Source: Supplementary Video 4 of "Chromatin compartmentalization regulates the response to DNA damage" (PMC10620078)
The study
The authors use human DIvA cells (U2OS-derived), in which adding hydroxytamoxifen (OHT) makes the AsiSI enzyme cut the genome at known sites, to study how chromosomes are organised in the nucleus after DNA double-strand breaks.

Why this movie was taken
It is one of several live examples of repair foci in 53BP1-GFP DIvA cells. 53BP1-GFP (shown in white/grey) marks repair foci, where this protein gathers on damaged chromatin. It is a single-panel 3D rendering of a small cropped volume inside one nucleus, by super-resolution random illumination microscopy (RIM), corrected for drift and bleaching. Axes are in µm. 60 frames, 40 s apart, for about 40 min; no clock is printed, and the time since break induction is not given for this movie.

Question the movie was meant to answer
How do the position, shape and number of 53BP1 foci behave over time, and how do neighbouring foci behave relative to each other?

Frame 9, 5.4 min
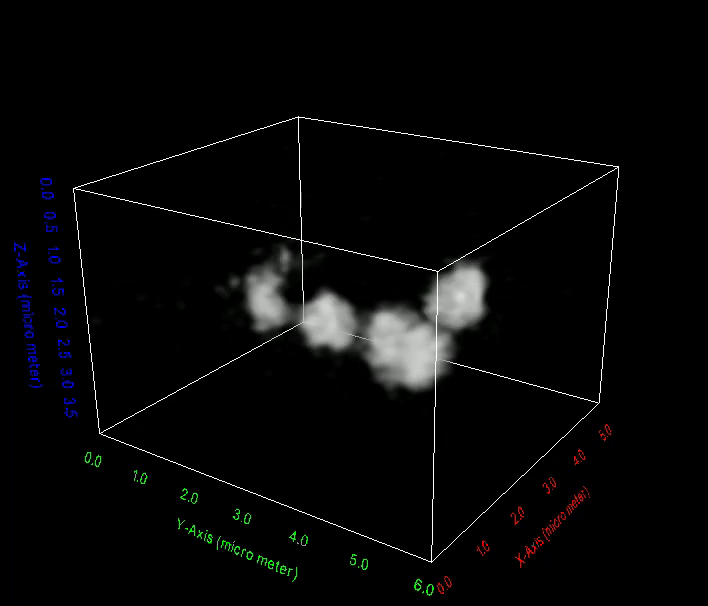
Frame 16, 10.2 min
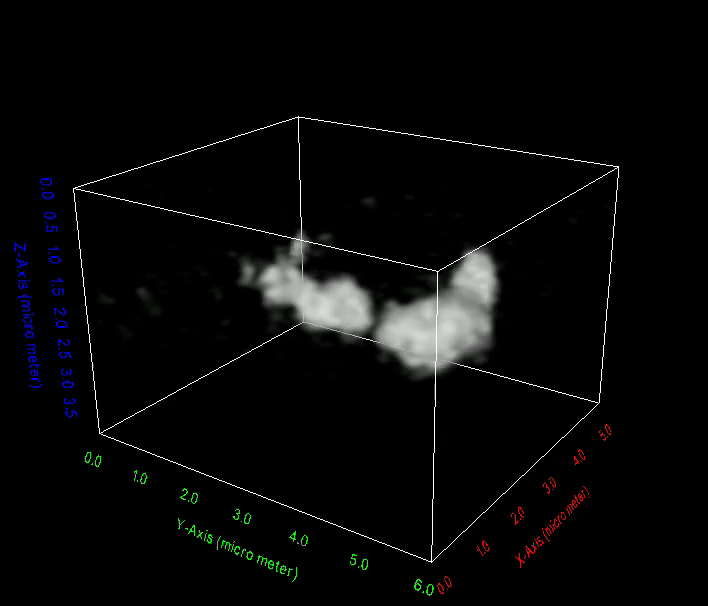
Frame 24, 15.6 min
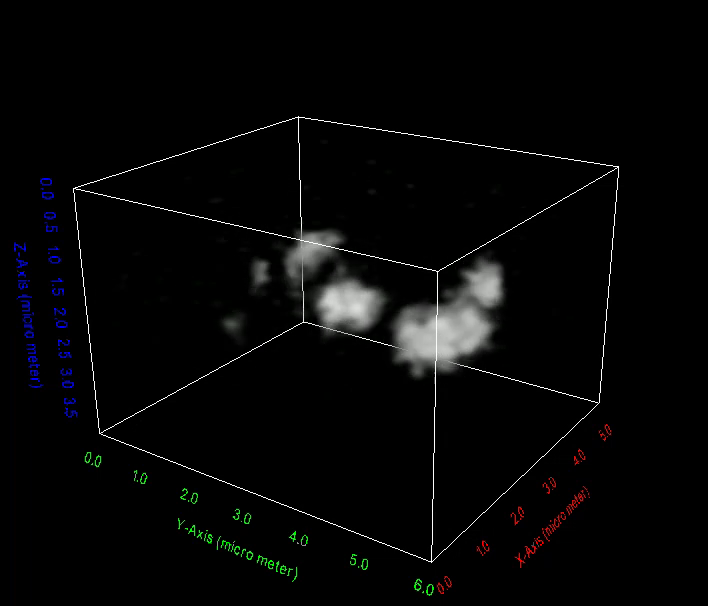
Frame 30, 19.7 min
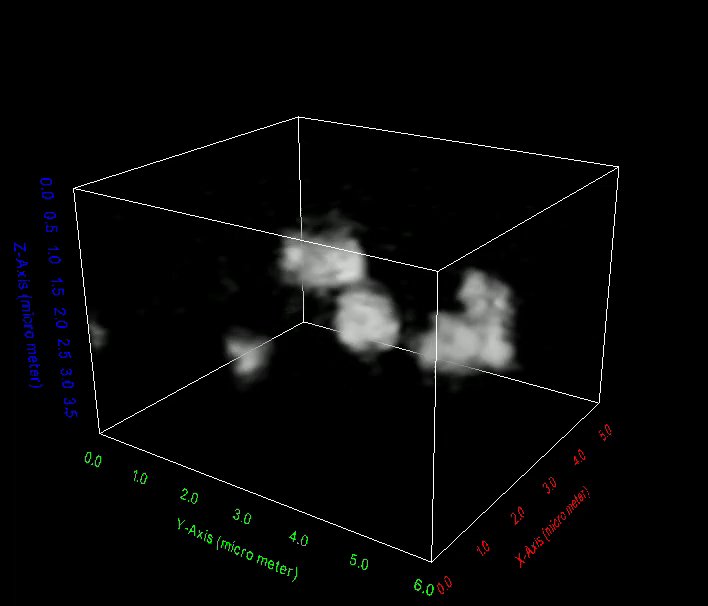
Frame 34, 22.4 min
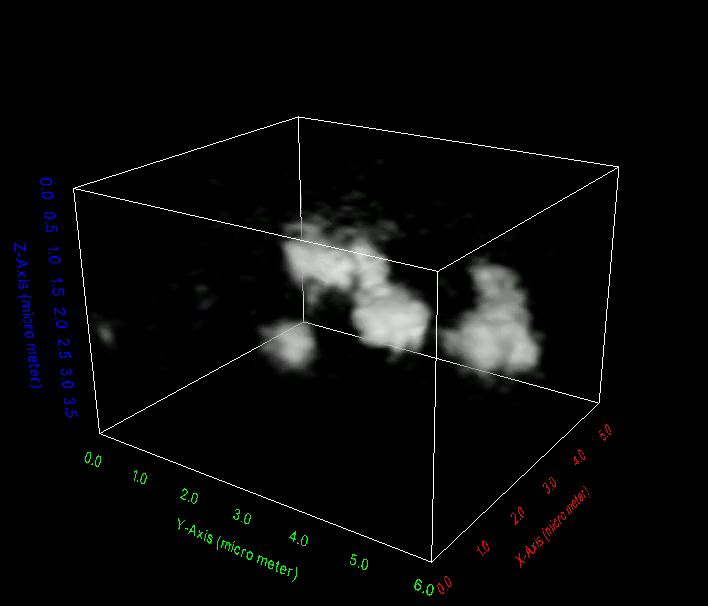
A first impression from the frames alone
53BP1 occupancy moves from one part of a damaged region to a site about 0.5 µm away. Seen: the original bulk of the irregular focus breaks into dim strands (about 11-15 min). The adjoining weak patch, present since frame 1, then condenses and fills into a body larger than the old focus by about 17.6 min, while the old site stays almost empty. Established: 53BP1 binds ubiquitinated and methylated nucleosomes reversibly over large marked domains. Inference: one extended domain may change which part holds 53BP1, or two neighbouring breaks may exchange loading states. Movement of one body is less direct, because the weak patch was already there.

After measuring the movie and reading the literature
A repair focus fades while its neighbour fills
In one event in one human cell nucleus, a cluster of the repair protein 53BP1 fades into dim strands and about three minutes later the faint patch beside it swells into a larger bright body, but the movie cannot show that protein or damage mark passed from one to the other.

First, what is missing. To say that 53BP1 occupancy moved within one damaged region needs a label for that region and the uncropped volume. Neither exists here. The tests that could be run do not favour a transfer.

What is seen is one event in one of six movies. An irregular bright 53BP1 body has a faint patch beside it from the first frame. By frame 27 the old body is gone and a larger, brighter one stands at the patch. The whole scene drifts, so I moved the measuring circles with neighbouring foci. Relative to the right-hand group, the old site falls from 0.157±0.027 to 0.05 by frames 20-23, and the patch rises from 0.06 to 0.33 by frames 27-30; the order held in all six settings and with the newcomer as reference, although the old circle empties less completely there.

The first reading needs correcting. The old bulk lasts to frame 18, carried by drift, and drops at frames 19-20. The main fill begins about 2.7 min later, and the sites are at least about 0.8 µm apart in projection (inference).

The combined signal dips from 0.22 to 0.15 and then climbs to 0.36, and changes at the two sites are uncorrelated (r about 0). That argues against fast exchange, not against slow transfer. Other foci dim in the same minutes, so some of the dip is shared.

Each half also occurs alone: one Video 5 body fades to nothing without refilling there, and one Video 6 body fills within about 3 min without a fading neighbour. None of five other movies shows the full sequence, judged largely from sampled frames. I prefer two independent neighbours, at about 45%.

Two plain rivals stay open. A dim trail and a fairly gradual centroid shift would suit one moving, reshaping body. Entry from outside the crop or from depth would suit growth in both area and brightness, and crop faces visibly cut foci in other movies. One rendered view cannot decide.

The source paper uses these movies for clustering and slow, non-rounding fusions; the text, Fig. 2, Extended Data Figs 2 and 3 and the review passages examined do not show this event. The nearest opened work reports amorphous, shape-changing 53BP1 foci with subcompartments. What remains new is a single fade-then-fill sequence, cause unknown: a modest case of known focus remodelling.

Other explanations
1. One irregular body moving and reshaping, ~22%. For: a dim continuous trail in the kymograph; cluster centroid relative to the newcomer goes from (-46,-26) at f18 to (-34,-51) at f27, with no step above ~20 px (f23-24 ~14 px, f25-26 ~18 px). Spread stays 23-28 px, so no clear two-site separation in that measure. Against: distinct patch from f1; dip then overshoot. The reader's refuting condition is not excluded.

2. A body entering or turning into view (crop face or depth), ~23%. For: projected area grows together with brightness, 2020 to 4675 px and p90 141 to 188, frames 24-27; the Video 6 fill grows mainly in area (444 to 2264 px, f18-22) with p90 134 to 161, so growth alone does not separate entry from recruitment; foci cut by crop faces are visible in Videos 3 and 6; the movie is a crop made after drift correction. Against: no flat cut face seen on this body; patch already present.

3. Occupancy switching within one domain or between linked breaks (reader's idea), ~7%. For: adjacency, strands, order. Against: lag, non-conservation, no anticorrelation, no domain marker, 0 of 5 repeats.

4. Display or processing alone, ~3%. Global fluctuation is real, but ratios to the right-hand group still change about 3-fold down (6-fold by f27-30) and 5-fold up.

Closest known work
Nearest opened: PMC12461648 (passages). Amorphous 53BP1-EGFP foci in RPE1 cells change shape dynamically and have subcompartments of different 53BP1 mobility; it also cites frequent fusion and rare fission of 53BP1 foci from earlier work. Same: irregular, internally uneven, reshaping 53BP1 foci. Different: cell, damage, method. Left as new: one sequence of fade then adjoining fill with a ~2.7 min lag, 1 event.
PMC10620078 (source, opened): half-FRAP shows no significant interfacial barrier for 53BP1 at 4 h; irregular slow fusions.
PMC9340495 (opened by keyword only; hits only in its reference list): subcompartments in DSB foci, not informative on dynamics.
Abstract/opening only, not opened: PMC5855741 (live rise and decline of 53BP1 foci), PMC5290537 (pairing of 53BP1 foci), PMC6415866 (yeast Rad51 foci that coalesce and dissociate).
PMC6694294 tried, not in the open collection, so earlier fusion/fission work was not read directly.

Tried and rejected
Fixed boxes alone: rejected, the scene drifts. Tight exchange: no support, sum not conserved and changes uncorrelated. Telling entry from recruitment by area versus brightness: inconclusive, both grow. Using Video 5 as a second view of the same bodies: the shared frame-48 stripe (highest stripe score in both) suggests one acquisition, but new bodies appear at different frames (about 6 and 24 here, 11 and 40 there), so treated as a different region; not proved. Whole-movie brightness correlation was weak (r 0.29 with Video 5). Global brightness as sole cause: rejected by ratios.

